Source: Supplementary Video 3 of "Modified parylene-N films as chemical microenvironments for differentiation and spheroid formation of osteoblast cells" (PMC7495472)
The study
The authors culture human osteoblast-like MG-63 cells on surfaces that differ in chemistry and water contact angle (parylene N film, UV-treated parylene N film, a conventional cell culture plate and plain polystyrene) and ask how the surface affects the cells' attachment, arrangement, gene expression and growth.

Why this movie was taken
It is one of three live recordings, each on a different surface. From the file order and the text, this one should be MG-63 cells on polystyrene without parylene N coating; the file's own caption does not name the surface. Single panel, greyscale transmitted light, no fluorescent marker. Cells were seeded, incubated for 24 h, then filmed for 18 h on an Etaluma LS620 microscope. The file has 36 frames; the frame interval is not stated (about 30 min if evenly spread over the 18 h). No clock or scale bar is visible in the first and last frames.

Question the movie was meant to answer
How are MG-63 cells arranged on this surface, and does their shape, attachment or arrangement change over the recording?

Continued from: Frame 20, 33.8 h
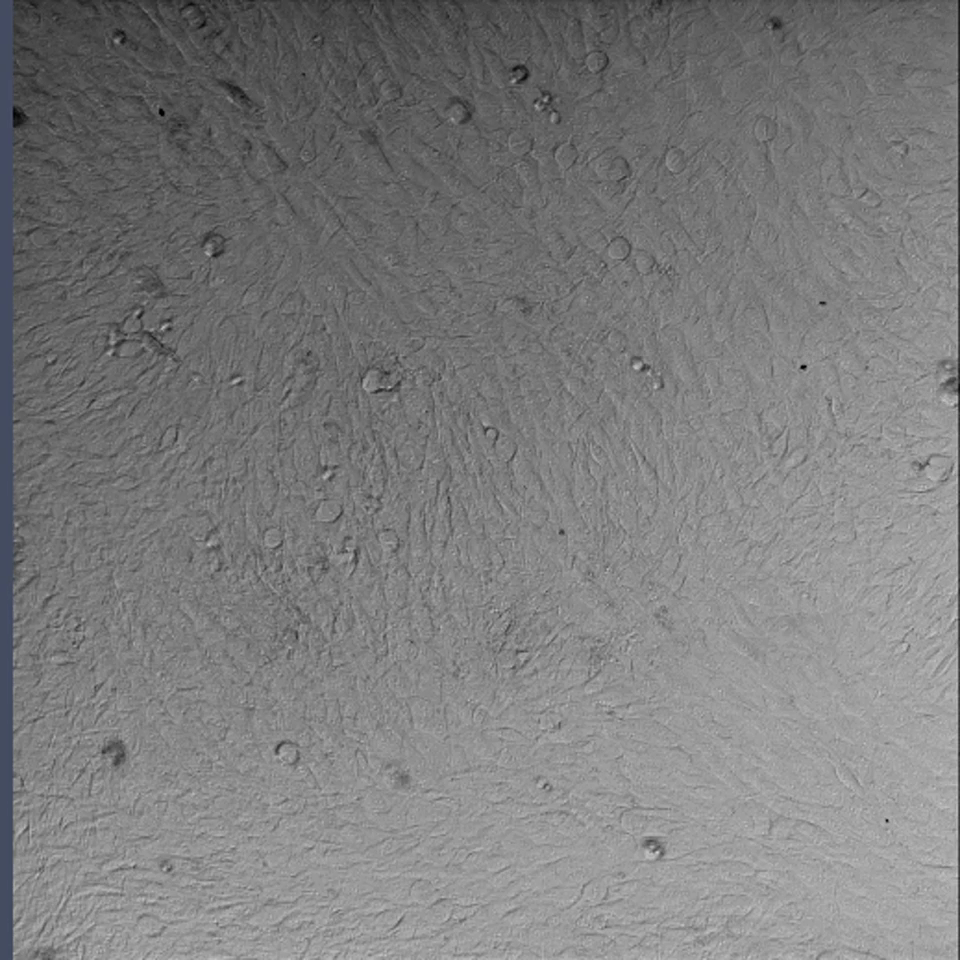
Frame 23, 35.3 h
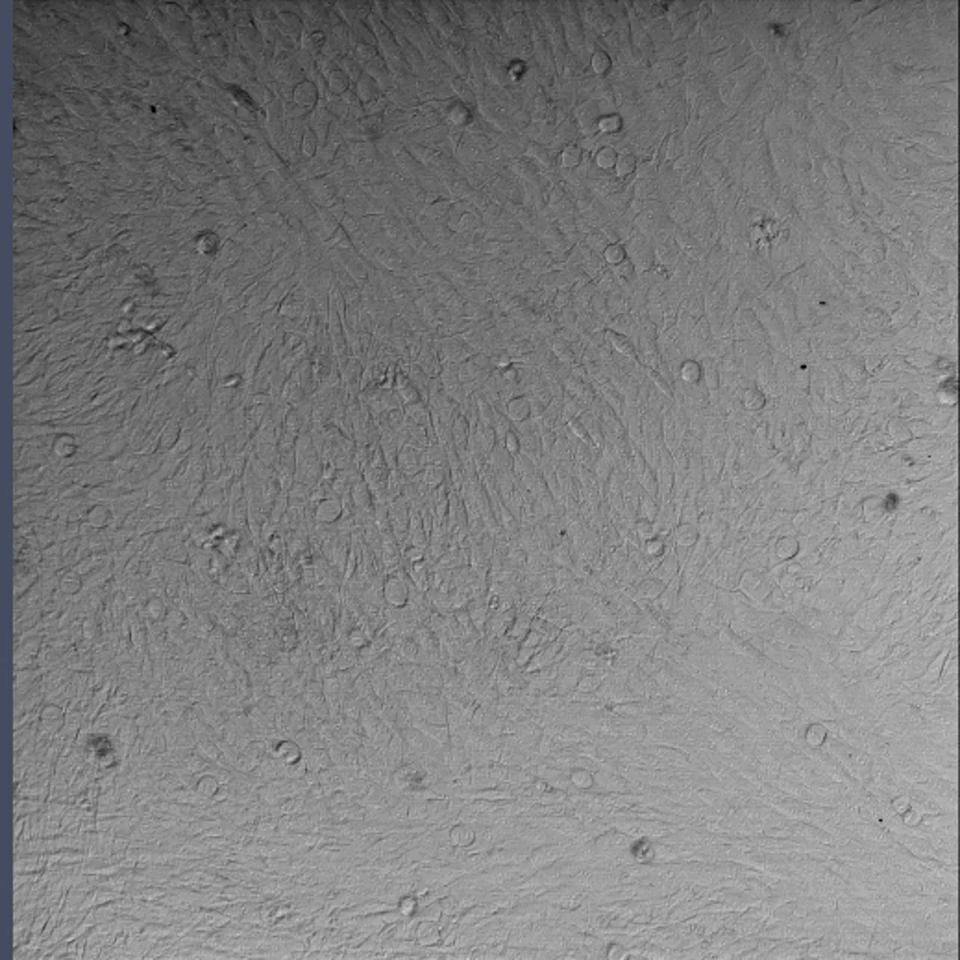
The sheet shows daughters regaining the tissue's alignment after division. The two small bodies right of centre elongate by 34.3 h and become slender spindles lying nearly end to end along the local stream by 35.3 h, so they were daughters, not fragments. Neighbours and retraction fibres probably guide that respreading.

Rounding continues in many places, with new smooth spheres across the lower half and right side. In the upper centre-right, a sphere at 34.8 h lengthens into a blunt oblong by 35.3 h, consistent with anaphase, though no furrow is clear.

Blebbing is fast and often short-lived. An upper-right sphere present at 34.8 h becomes a bleb cluster half an hour later. The ragged left-centre cell erupts into blebs at 34.3 h, then is replaced by flatter outlines and granules, so respreading or loss of debris is possible. Another cluster forms farther down at left by 34.8 h and persists, its fate open. The lower-left sphere remains undivided, and the streams keep their directions.

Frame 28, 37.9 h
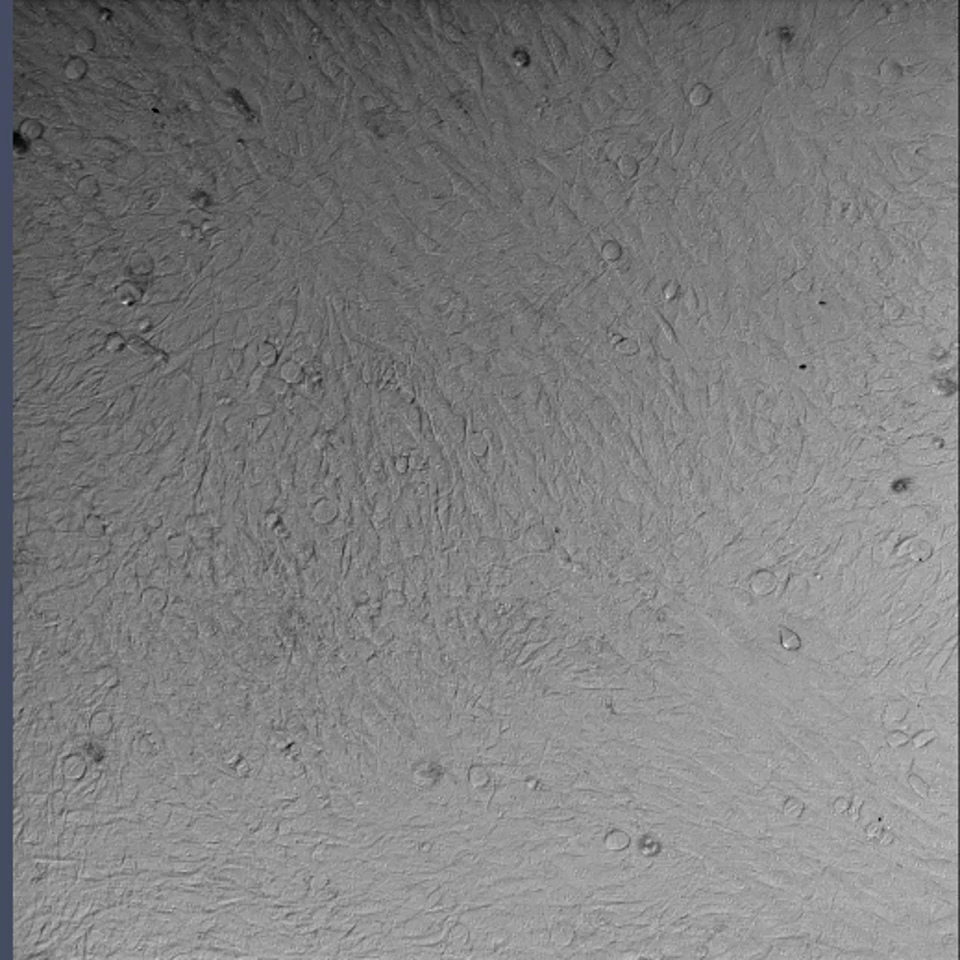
The sheet now shows the full mitotic sequence in several cells, along with exceptions that stall. Near the lower right edge, one cell goes from a pale outline to a crisp sphere to two lens-shaped daughters within about an hour. Its lower neighbour, round at 36.3 h, pairs by 37.4 h and is then flattening. A sphere near the bottom yields two elongated daughters by 36.9 h, which blend in half an hour later. Rebuilding adhesions is thus about as fast as dividing. The upper oblong cell became a pair by 35.8 h, supporting anaphase.

Two cells that had been round since the recording began now break up. The lower-left sphere turns lobed by 36.9 h, then leaves small granular bodies; the last smooth cell of the left-hand group becomes double-lobed by 37.4 h and is fragments by 37.9 h. Both had stayed round for more than 12 h, so death after prolonged mitotic arrest or failed attachment is likely; in drug-treated cancer cells, long arrest can end in death (PMC4868679).

Other cells stay round. A large polygonal cell at right rounds by about 36 h and is still undivided at 37.9 h, perhaps in delayed or polyploid mitosis; two upper centre-right spheres persist throughout. A cell right of centre becomes teardrop-shaped, perhaps regaining a foothold. The streams remain aligned.

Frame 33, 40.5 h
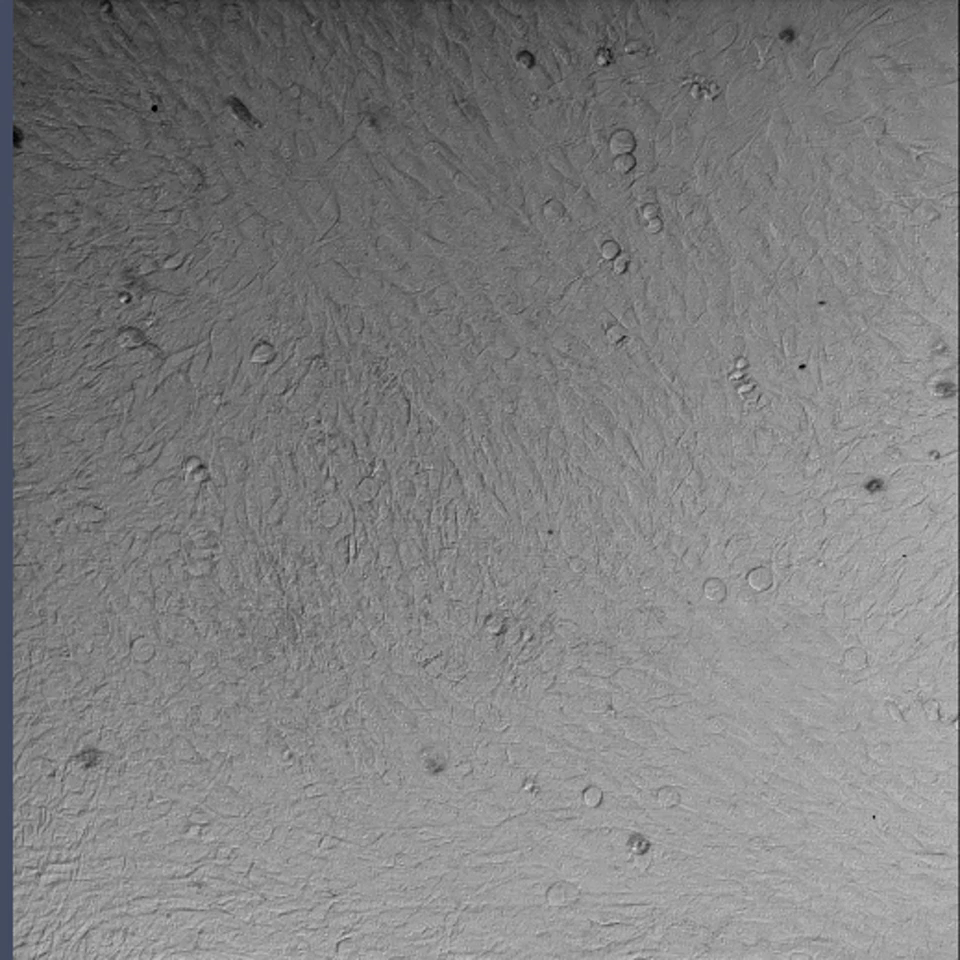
The sheet continues to divide, and the upper centre-right is now crowded with rounded cells, not all of them sisters. The long-persistent spheres there each gain a touching partner by 39.9 h. In the uppermost pair, a larger pale neighbour swells up beside an already round cell, so these are probably two cells rounding independently. The pair below could be a late division or another neighbour. Between them, a single sphere splits into a matched pair by 40.5 h, a likely division.

The teardrop cell right of centre becomes two small bodies by 38.4 h and blends in by 38.9 h, so it was probably dividing rather than regaining a foothold as I suggested. The large polygonal cell remains round after about 4.5 h, strengthening the case for mitotic delay.

Blebbing again starts abruptly: two smooth spheres at right become bleb clusters in the last half hour, outcome open. Many spheres on the left have gone, probably respread, and the streams keep their alignment.

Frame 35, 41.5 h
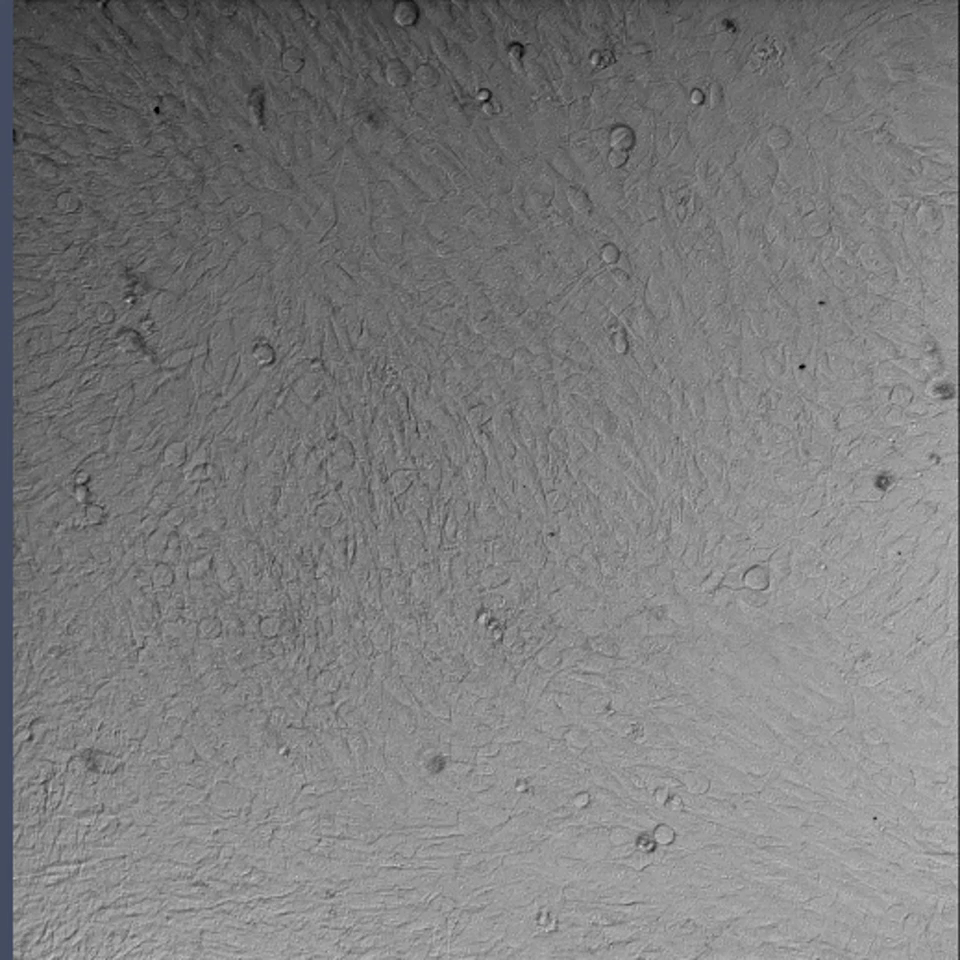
Rounding and respreading remain quick for most cells, while a few stay round. In the crowded upper centre-right, the matched pair is lost in the sheet by 41.0 h, supporting division. In the pair below, one partner becomes lens-shaped and then flattens while the other stays round, which favours independently rounding neighbours over sisters. The sphere beside the large polygonal cell becomes small ragged bodies by 41.0 h, then faint outlines, a probable division. The large cell itself is still round after more than five hours, strengthening the case for mitotic delay.

The two bleb clusters at right part ways. The lower is no longer distinct by 41.0 h, so it probably respread; the upper resolves into round bodies, then a small sphere beside a paler cell, perhaps unequal daughters or partial recovery. Near the left edge a newly rounded cell blebs by 41.5 h. New spheres cluster near the top, probably entering mitosis. Despite this turnover, the streams keep their alignment.

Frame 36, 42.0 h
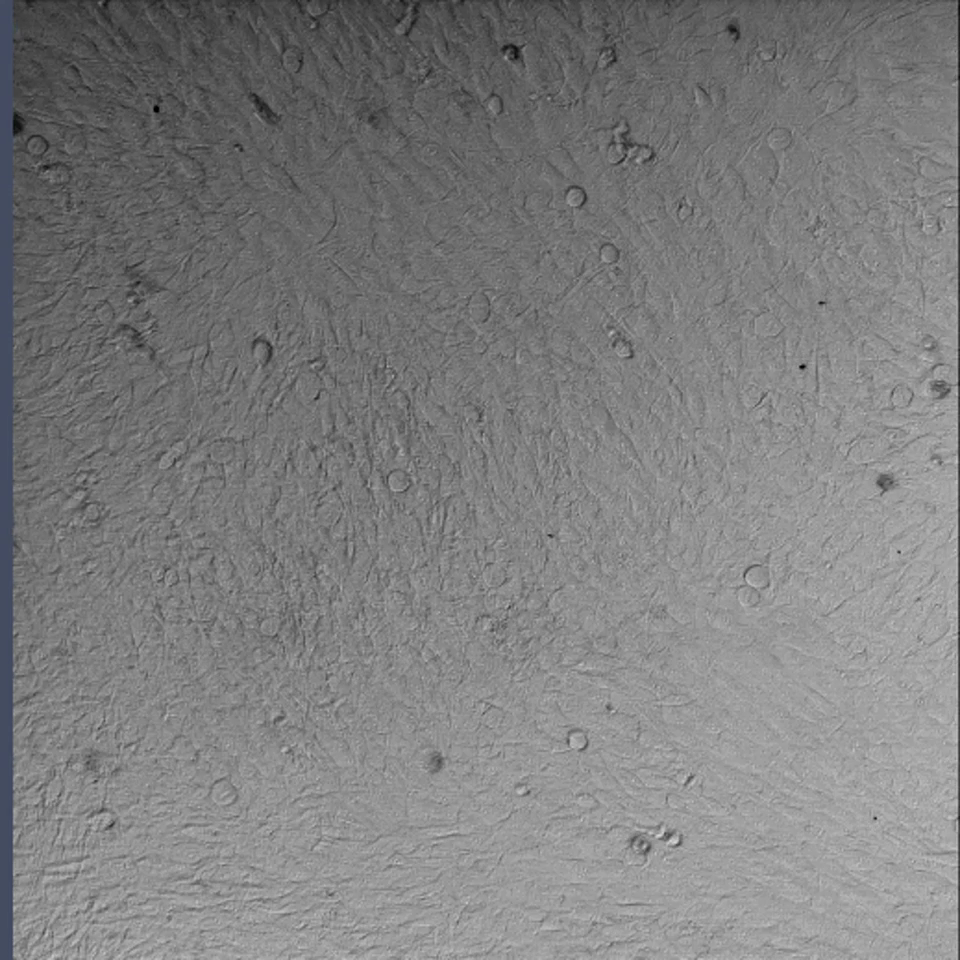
The sheet ends the recording as it began, attached, aligned and still turning over through brief rounding. In the crowded upper centre-right, the uppermost rounded pair erupts into a cluster of blebs around a remaining round body within half an hour. One partner had been round since about 28 h and the larger only since 39.9 h; which of them blebs cannot be told. A burst of cortical contraction probably drives this, but the recording stops before respreading or fragmentation could separate irregular division from death. A new smooth sphere appears just below it, and others appear near the left edge, left of centre and in the lower half, probably entering mitosis.

Other cells regain their hold: a sphere at the top edge becomes elongated, the left-edge blebbing cell is reduced to faint outlines, and a bleb cluster near the top right gives way to a smooth rounded body. The large polygonal cell remains round after about six hours, now with a smaller sphere touching it, either a neighbour rounding or an unequal daughter. Over 18 h, individual cells repeatedly let go and reattach while the streams turn by only about 5°, and the sheet's local movement slows by roughly 30%, probably as it crowds. Attachment here is firmer than bare polystyrene would suggest, if the surface assignment is right.

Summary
MG-63 cells form a thin, crowded sheet in which elongated neighbours align into streams. This order rests on adhesion, presumably integrins gripping adsorbed serum proteins, and on contact between cells. The sheet is already attached and nearly continuous at 24.0 h, and by 42.0 h its streams have turned by only about 5° (median). Local movement slows by roughly 30% over the recording, probably from crowding. Within the sheet, cells repeatedly round up, divide and respread, typically one or two frames per stage. A matched pair at 33.3 h has merged into the sheet by 33.8 h, and two daughters near the centre-right regain spindle shape along the local stream by 35.3 h.

Some cells leave this cycle. Several smooth cells already round at 24.0 h never respread and later break up. At left, one blebs by 27.1 h, extends a beaded strand by 28.6 h and lies in separate bodies by 30.2 h, probably by apoptosis; others follow near the top centre at 29.7 h, at lower left at 36.9 h and at left by 37.9 h. Other cells bleb and then flatten or yield two bodies.

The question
The cells lie in a flat, nearly confluent sheet of aligned spindles, with scattered rounded cells on it. Overall arrangement and attachment barely change: frames at 24.0, 33.3 and 42.0 h show the same streams and no sheet-wide detachment or clumping. Individual cells change shape often, as in the division and respreading at 32.7–33.8 h and the death at 27.1–30.2 h. The paper's other recordings give contrast: in Supplementary Video 1, thick multicellular strands pull in over nearly 18 h to compact clumps, leaving bare surface, whereas Video 2 shows a flat aligned sheet much like this one. The movie therefore answers the descriptive question clearly, but the surface question only partly: the files do not name the surfaces, adhesion strength is not measured, and initial attachment preceded filming.

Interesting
1. Prolonged rounding ends differently from brief rounding. The lower-left cell stays round from 24.0 to 36.3 h and the last left-hand cell from 24.0 h to about 37 h before breaking up; two upper centre-right cells (from about 28 h and 33 h) and the large cell at right (about 36 to 42 h) also stay round for hours. Mitotic arrest, polyploid division or failed adhesion could explain this. I am confident of the long rounding, but not of its cause. Histone-H2B and tubulin reporters, with a mitotic-checkpoint inhibitor, would separate these.

2. Blebbing leads to different outcomes: fragmentation at 27.1–30.2 h, two elongated bodies at 27.6–28.1 h, and probable flattening at 31.7–32.2 h. Cortical contraction may serve both division and apoptosis. I am moderately sure that outcomes differ, since half-hour gaps can hide detachment. Minute-scale imaging with a caspase-3 reporter and annexin V, with and without ROCK inhibition, would test it.

3. Stream alignment survives division, and daughters rejoin it (34.3–35.3 h). Neighbours or retraction fibres may carry this orientation. The persistence is clear, the mechanism a guess. Compare division and respreading angles with local alignment in dense and sparse cultures, and after cutting retraction fibres by laser.

